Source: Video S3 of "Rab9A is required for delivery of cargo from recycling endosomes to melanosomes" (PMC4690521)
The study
The authors ask what the small GTPase Rab9A does in mouse melanocytes, where pigment-making proteins travel from recycling endosomes to melanosomes, the pigment organelles. They deplete Rab9A or related trafficking proteins with shRNA, or use mutant melanocyte lines, and look at pigment, cargo location and endosomes.

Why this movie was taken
It is one of a set filming the same marker in wild-type, knockdown and mutant cells. Here wild-type (melan-Ink4a) immortal mouse melanocytes were transduced with retrovirus carrying an shRNA against Rab9A (sh-3) and transfected with GFP-STX13 (green), a SNARE protein of recycling endosomes. Cells were filmed 48 h after transfection at 37°C and 5% CO2 on an Olympus IX81 fluorescence microscope. Single panel, green channel only; the label reads "WT (melan-Ink): RAB9A sh, GFP-STX13". The white box marks a region of the cell; its purpose is not stated in the caption. There are 21 frames; streams were captured over 3–5 min, but the frame interval for this file is not given. No clock or scale bar is visible.

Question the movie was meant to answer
What do GFP-STX13 structures look like, and how do they behave over time, in melanocytes with Rab9A knocked down?

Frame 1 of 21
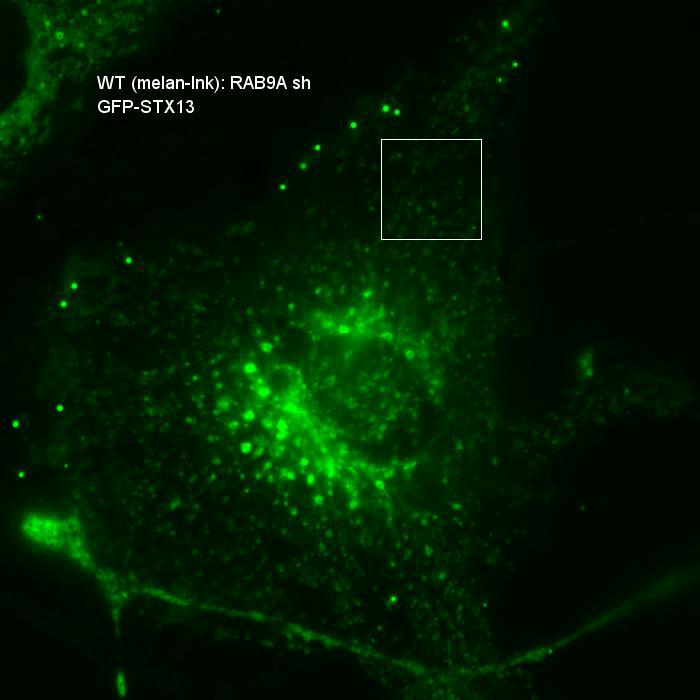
Melanocytes build pigment organelles by sending enzymes and transporters from recycling endosomes to maturing melanosomes. In other work, recycling endosomes extend thin tubules that carry this cargo toward melanosomes, with BLOC-1, AP-1 and the motor KIF13A helping to form and pull them [PMC6280653, PMC9081326]. STX13, a SNARE that drives membrane fusion, marks these membranes. Rab9A, a GTPase that recruits effectors to membranes, is classically linked to late endosome–Golgi traffic [PMC2693434]; in HeLa cells its knockdown reduced the number and length of such tubules only moderately [PMC6280653]. Here it is depleted to ask whether the STX13 carriers keep their tubular form and movement.

In this cell GFP-STX13 is concentrated beside and around the nucleus, where the Golgi and the endocytic recycling compartment usually lie. Larger rounded bodies crowd one side of that cluster, and at least one ring suggests STX13 on the membrane of a swollen compartment. At the far end of the cluster a faint, slightly curved strand runs from a bright body away from the nucleus, probably a tubule or a row of vesicles. Farther out, including in the boxed region, STX13 marks mostly small, separate puncta, and I see no long tubular network; tubules too fine or too dim could be missed. The rounded bodies could be enlarged endosomes or lysosomes containing misrouted STX13; GFP-STX13 alone cannot distinguish them, and overexpression could also enlarge endosomes. One still says nothing about motion, and there is no control cell in this frame.

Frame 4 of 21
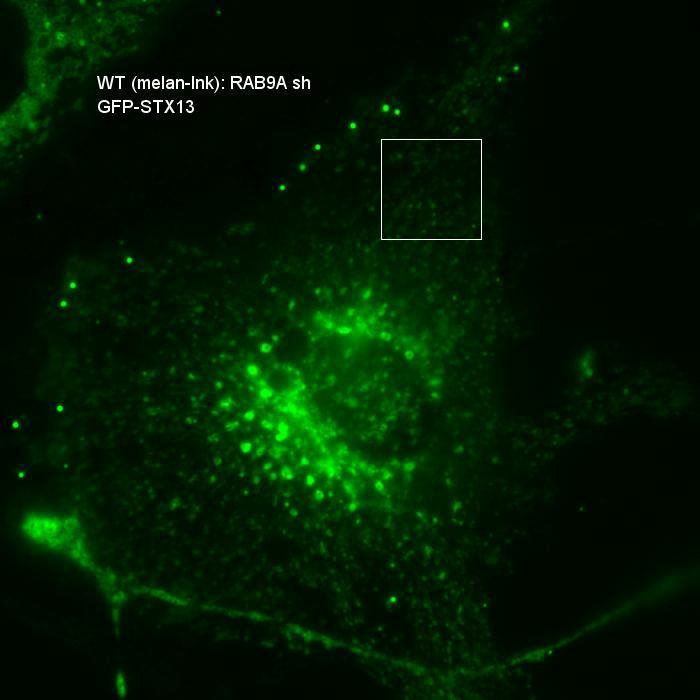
Both STX13 populations are mostly confined over this interval. The large bodies beside the nucleus jostle in place, and so do the small peripheral puncta: about three quarters of the puncta followed, including those in the boxed region, can still be matched to their starting positions three frames later, and from one frame to the next they shift no farther than the large bodies. The rest change brightness, leave focus or move too far to match. Carriers tethered to the cytoskeleton, docked, or caged by crowding would behave this way, but the marker cannot say which. I see no sustained directed run, although a fast carrier could be missed between frames.

The large bodies stay bright through their centres and do not as a group take on a rim, so nothing here shows swelling. Neighbouring bodies touch and shift against each other without a clear merger or split.

The curved strand leaving the far end of the cluster, away from the nucleus, persists, which makes a short tubule likelier than a chance row of vesicles. It does not lengthen. The cell therefore carries some tubule-like membrane alongside many punctate carriers.

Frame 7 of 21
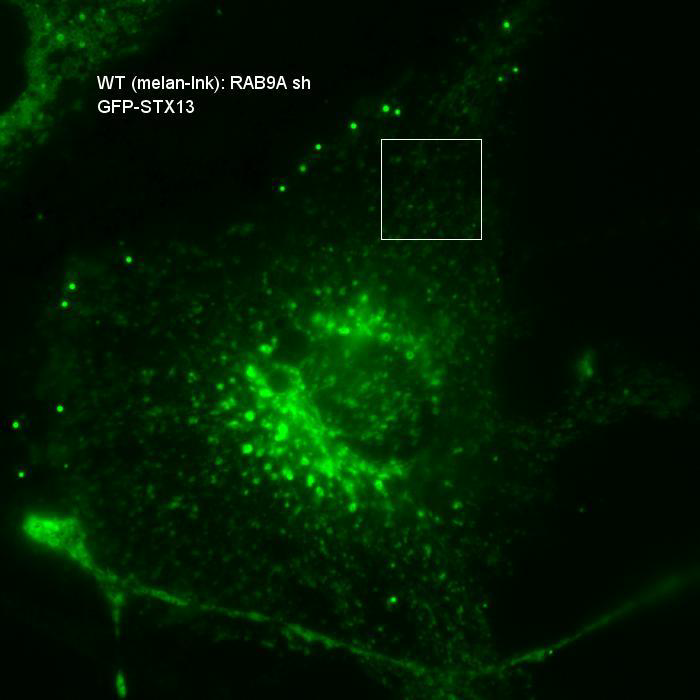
The perinuclear STX13 compartment stays in place while its fine organization keeps shifting, as expected of a sorting station whose membranes exchange constantly. The same large bodies can be recognized throughout, including a small ring at the far edge of the nucleus. The dark space beside the nucleus also keeps its STX13-lined border; it could be a large vacuole, or an unlabelled organelle with endosomes packed around it. None of the bodies clearly fuses or divides.

The clearest change is at the far end of the cluster: a bright rod that formed the tip of its projection along the nuclear margin is still there in frame 5, then fades and blurs by this frame. It may have moved back into the cluster, broken up or left focus; no fragment can be seen leaving. The strand running outward from the nearby bright body remains.

Along the nuclear border, fine strands stand out within the cluster, and a thin one reaches over the nuclear area. These could be short tubules, though aligned vesicles or slight refocusing could look the same. Farther out, STX13 carriers remain separate puncta, most of them near where they were, without a traceable long run. Whether loss of Rab9A limits how far tubules extend needs the control cell.

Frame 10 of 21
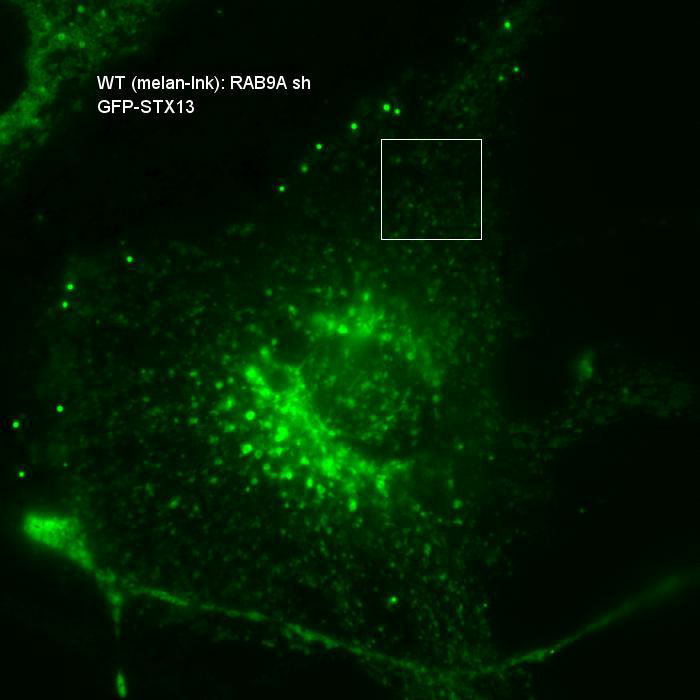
The recycling compartment holds its overall architecture while membrane at its far end is redistributed. The strand that ran outward from the bright body there fades, leaving a short tail, while signal on the nuclear side of that body strengthens until a bent, nearly continuous link joins it to the nuclear margin and the margin projection reappears. A tubule swinging over to another microtubule, or one extension shrinking as another grows, could produce this; a slight change in focal depth could too, since no membrane piece is seen travelling between them.

The other large perinuclear bodies, the small ring at the far edge of the nucleus and the STX13-lined dark space can be matched to their earlier positions. One body at the cluster's outer edge becomes smaller, less round and somewhat dimmer, without visible fusion or budding. The short strands along the nuclear border persist, including the one projecting from the rim of the dark space.

No strand lengthens toward the periphery, where STX13 still marks separate puncta that mostly jitter in place. Near the nucleus, then, short tubule-like membrane is remodelled after Rab9A shRNA; the control cell would have to show whether its limited reach differs from normal.

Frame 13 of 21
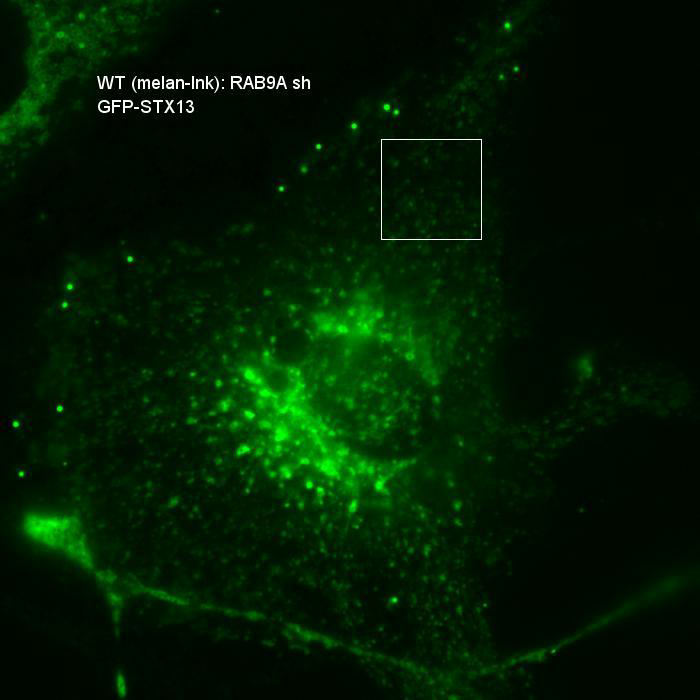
The recycling compartment is remodelling locally, and some of its membrane now looks more clearly tubular. At the end of the perinuclear cluster, the bent projection straightens into a tapering strand that runs from the bright body along the nuclear margin, lengthens slightly by frame 11, then holds its form. A thin line also appears beside the small STX13 ring across the nucleus and persists into this frame. Membrane drawn along a microtubule by a motor could produce either shape, although refocusing or vesicles lining up could too.

The large bodies still mostly hold their places. The one at the cluster's outer edge, round at the start of the movie, is now a smaller, elongated and dimmer spot at nearly the same site. It may have tipped, moved in depth or lost some STX13; no fusion or splitting is visible.

Peripheral carriers, including those in the box, remain separate puncta, many of them near their earlier positions. Tubule formation is therefore probably not abolished after Rab9A shRNA, but the tubules I see are short and stay near the nucleus.

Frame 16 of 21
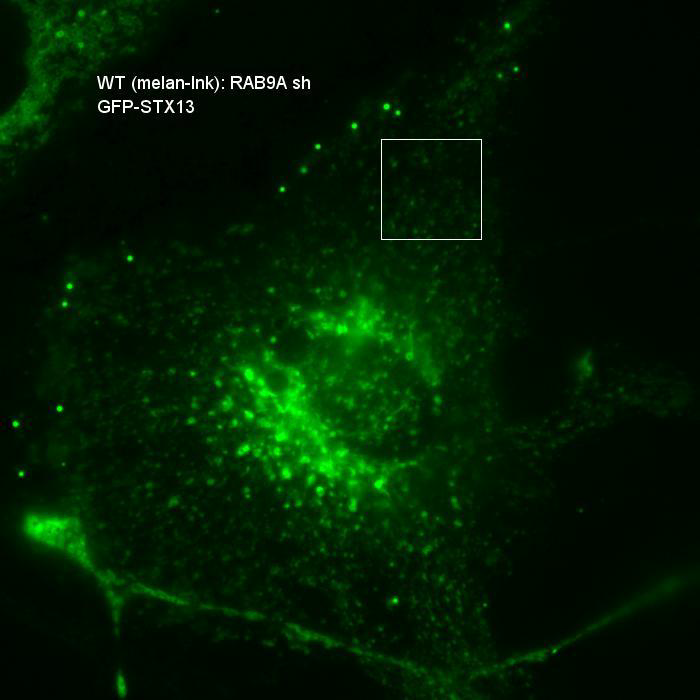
The recycling compartment keeps its tubule-like extension while STX13 along it becomes uneven. The strand along the nuclear margin holds its length, and its outer half brightens and looks slightly beaded, while the stretch linking it to the bright STX13 body at its base grows fainter. Membrane or STX13 moving along a persisting tubule could do this, as could part of the strand tilting out of focus or vesicles aligning; I see no released fragment travelling away from it. The bright body keeps the short tail that points away from the nucleus, left where a longer strand ran earlier in the movie.

A new faint, short streak appears beyond the strand's tip, just outside the nuclear margin, and lies a little nearer the nucleus in frame 16 than in frame 15. It could be a small elongated carrier or a piece of tubule coming into focus.

The fine line over the nucleus brightens and the one beside the small ring persists. The large bodies mostly keep their places, and peripheral STX13 carriers remain separate puncta that largely jitter. After Rab9A shRNA this cell can still maintain a short extension, but it does not lengthen into the periphery.

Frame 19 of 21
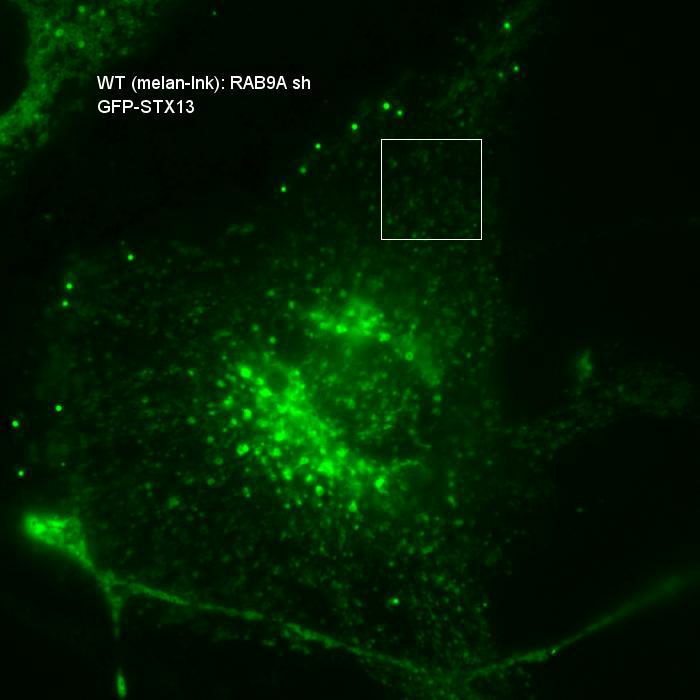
The recycling compartment forms or reveals a second thin extension. The short streak that lay just outside the nuclear margin is closer to the nucleus in frame 17, and by frames 18–19 a fine curved line connects it to puncta at the nuclear edge. A carrier travelling inward and drawing into a tubule, a tubule growing out to meet it, or a membrane already there coming into focus would all fit; the movie does not settle the direction of growth.

The older strand along the nuclear margin persists as a nearly continuous line with its tip almost unmoved, bending slightly, as if held along a microtubule. Its lasting form argues against a short-lived extension.

The fine line over the nucleus stays visible but becomes fainter and more beaded, and the one beside the small ring fades, so these structures may be fragmenting, refocusing, or aligned vesicles. A bright STX13 punctum at the edge of the upper cluster, near the small ring, brightens where it already sat; it may have gained STX13, come into better focus or been overlapped by another carrier.

Most large bodies hold position, and peripheral carriers remain small puncta, mostly confined. This cell thus carries at least two short extensions near the nucleus after Rab9A shRNA, without visible long tubules reaching outward.

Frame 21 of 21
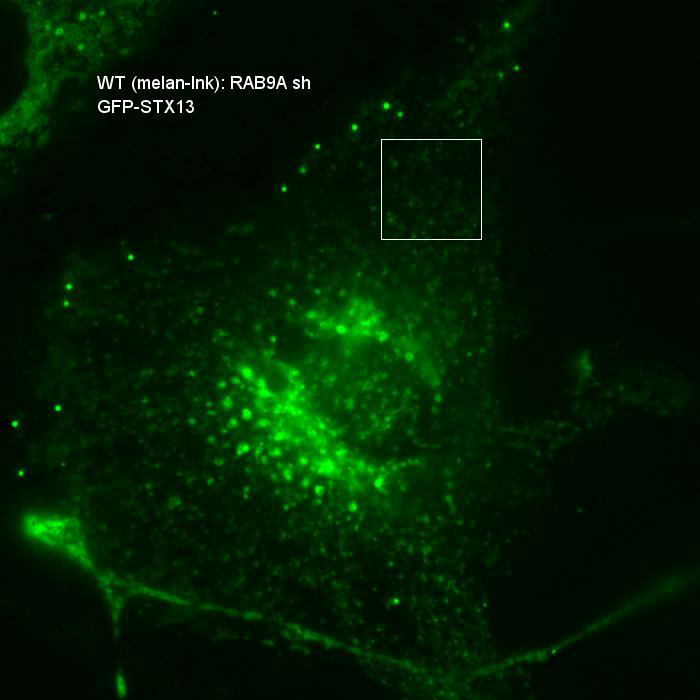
The recycling compartment ends the movie with its layout intact. The large STX13 bodies, the small ring, the bordered dark space and the brightened punctum near the ring all keep their places. The strand along the nuclear margin stays in position and looks slightly more beaded, without extending outward. Since its continuity has varied before while its tip stayed put, this is more likely uneven STX13 along one persisting membrane, aligned vesicles or slight refocusing than scission. The newer curved line beside it also persists, somewhat fainter. The fine line over the nucleus is still discernible, whereas the one beside the small ring is now hard to find.

Peripheral carriers, including those in the box, remain separate puncta. Over the whole movie many small puncta can be matched from the first frame to the last, so much of this population jitters in place. The boxed carriers have not dimmed overall, so bleaching is not reshaping the picture.

In this Rab9A-shRNA cell, then, STX13 carriers are mostly punctate, with a few short tubule-like extensions near the nucleus. The wild-type cell filmed in the same series likewise shows a perinuclear cluster and mainly separate peripheral puncta, with no obvious long network at this resolution. Puncta alone therefore cannot be credited to Rab9A loss; a difference in tubule number or length would need many cells and measured knockdown.

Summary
Melanocytes send pigment cargo from recycling endosomes to melanosomes in small membrane carriers. The SNARE STX13 travels on these membranes and helps them fuse. In this Rab9A-shRNA cell, the recycling compartment stays beside and around the nucleus from frame 1 to 21, within a stream of probably 3–5 min (the frame interval is unknown). Most large STX13 bodies there jostle in place; one at the outer edge shrinks and dims from about frame 9. No fusion or fission is clear. Small peripheral puncta are confined as well: about three quarters can be followed over three frame steps and roughly a quarter to a half through the whole movie, with almost no sustained directed runs.

Some membrane near the nucleus looks tubular. A strand running outward from the far end of the cluster (frames 1–7) fades by about frame 9, while a projection along the nuclear margin, which had blurred at frame 7, rebuilds and is straight by 11–13. It keeps its length to frame 21 although its continuity varies. A second, curved line appears beside it at frames 17–19. None reaches far into the periphery.

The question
The movie answers this partly. GFP-STX13 structures are mostly small, separate puncta in the periphery, including the boxed region, plus a stable perinuclear cluster with larger, occasionally ring-like bodies. Short tubule-like strands lie near the nucleus throughout, but no long peripheral network appears. Over time both puncta and large bodies mostly jitter in place, while the short strands remodel. Absolute speed and tubule lifetime remain unresolved, and carriers that move far between frames would be missed.

The movie cannot show that Rab9A loss causes this form. The wild-type cell filmed in the same series also has a perinuclear cluster and mainly punctate peripheral STX13, with no obvious long network; its puncta stray somewhat farther and more of them make short straight runs, but that is one cell against one, with scale and interval unknown. In HeLa cells, Rab9A knockdown only moderately reduced recycling-tubule number and length [PMC6280653], a difference that needs many cells, measured knockdown and rescue with shRNA-resistant Rab9A. Very fine or dim tubules could be missed.

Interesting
First, a dark space beside the nucleus keeps an STX13-lined border throughout. It could be a swollen endosome or an unlabelled organelle with endosomes packed around it. I am sure it persists, unsure what it is. Fluid-phase dextran, with LAMP1 and EEA1 labelling or correlative electron microscopy, would distinguish these, and lower GFP-STX13 expression would test overexpression.

Second, at frames 15–19 a short streak outside the nuclear margin shifts toward the nucleus and a curved line then joins it to the nuclear edge. It might be a carrier drawn into a tubule, a growing tubule, or membrane coming into focus. I am fairly confident the line is new, and have low confidence in its direction of growth. Faster imaging with a microtubule marker, optical sections and nocodazole could test it.

Third, a row of bright puncta along the cell's outer edge stays nearly fixed all movie. Many interior puncta are confined too, so this alone does not set them apart. They could be STX13 membrane trapped at edge contacts or left in retraction fibres, or merely fluorescent debris. Confidence in their biological origin is low. A membrane dye, brightfield imaging and untransfected controls would help.

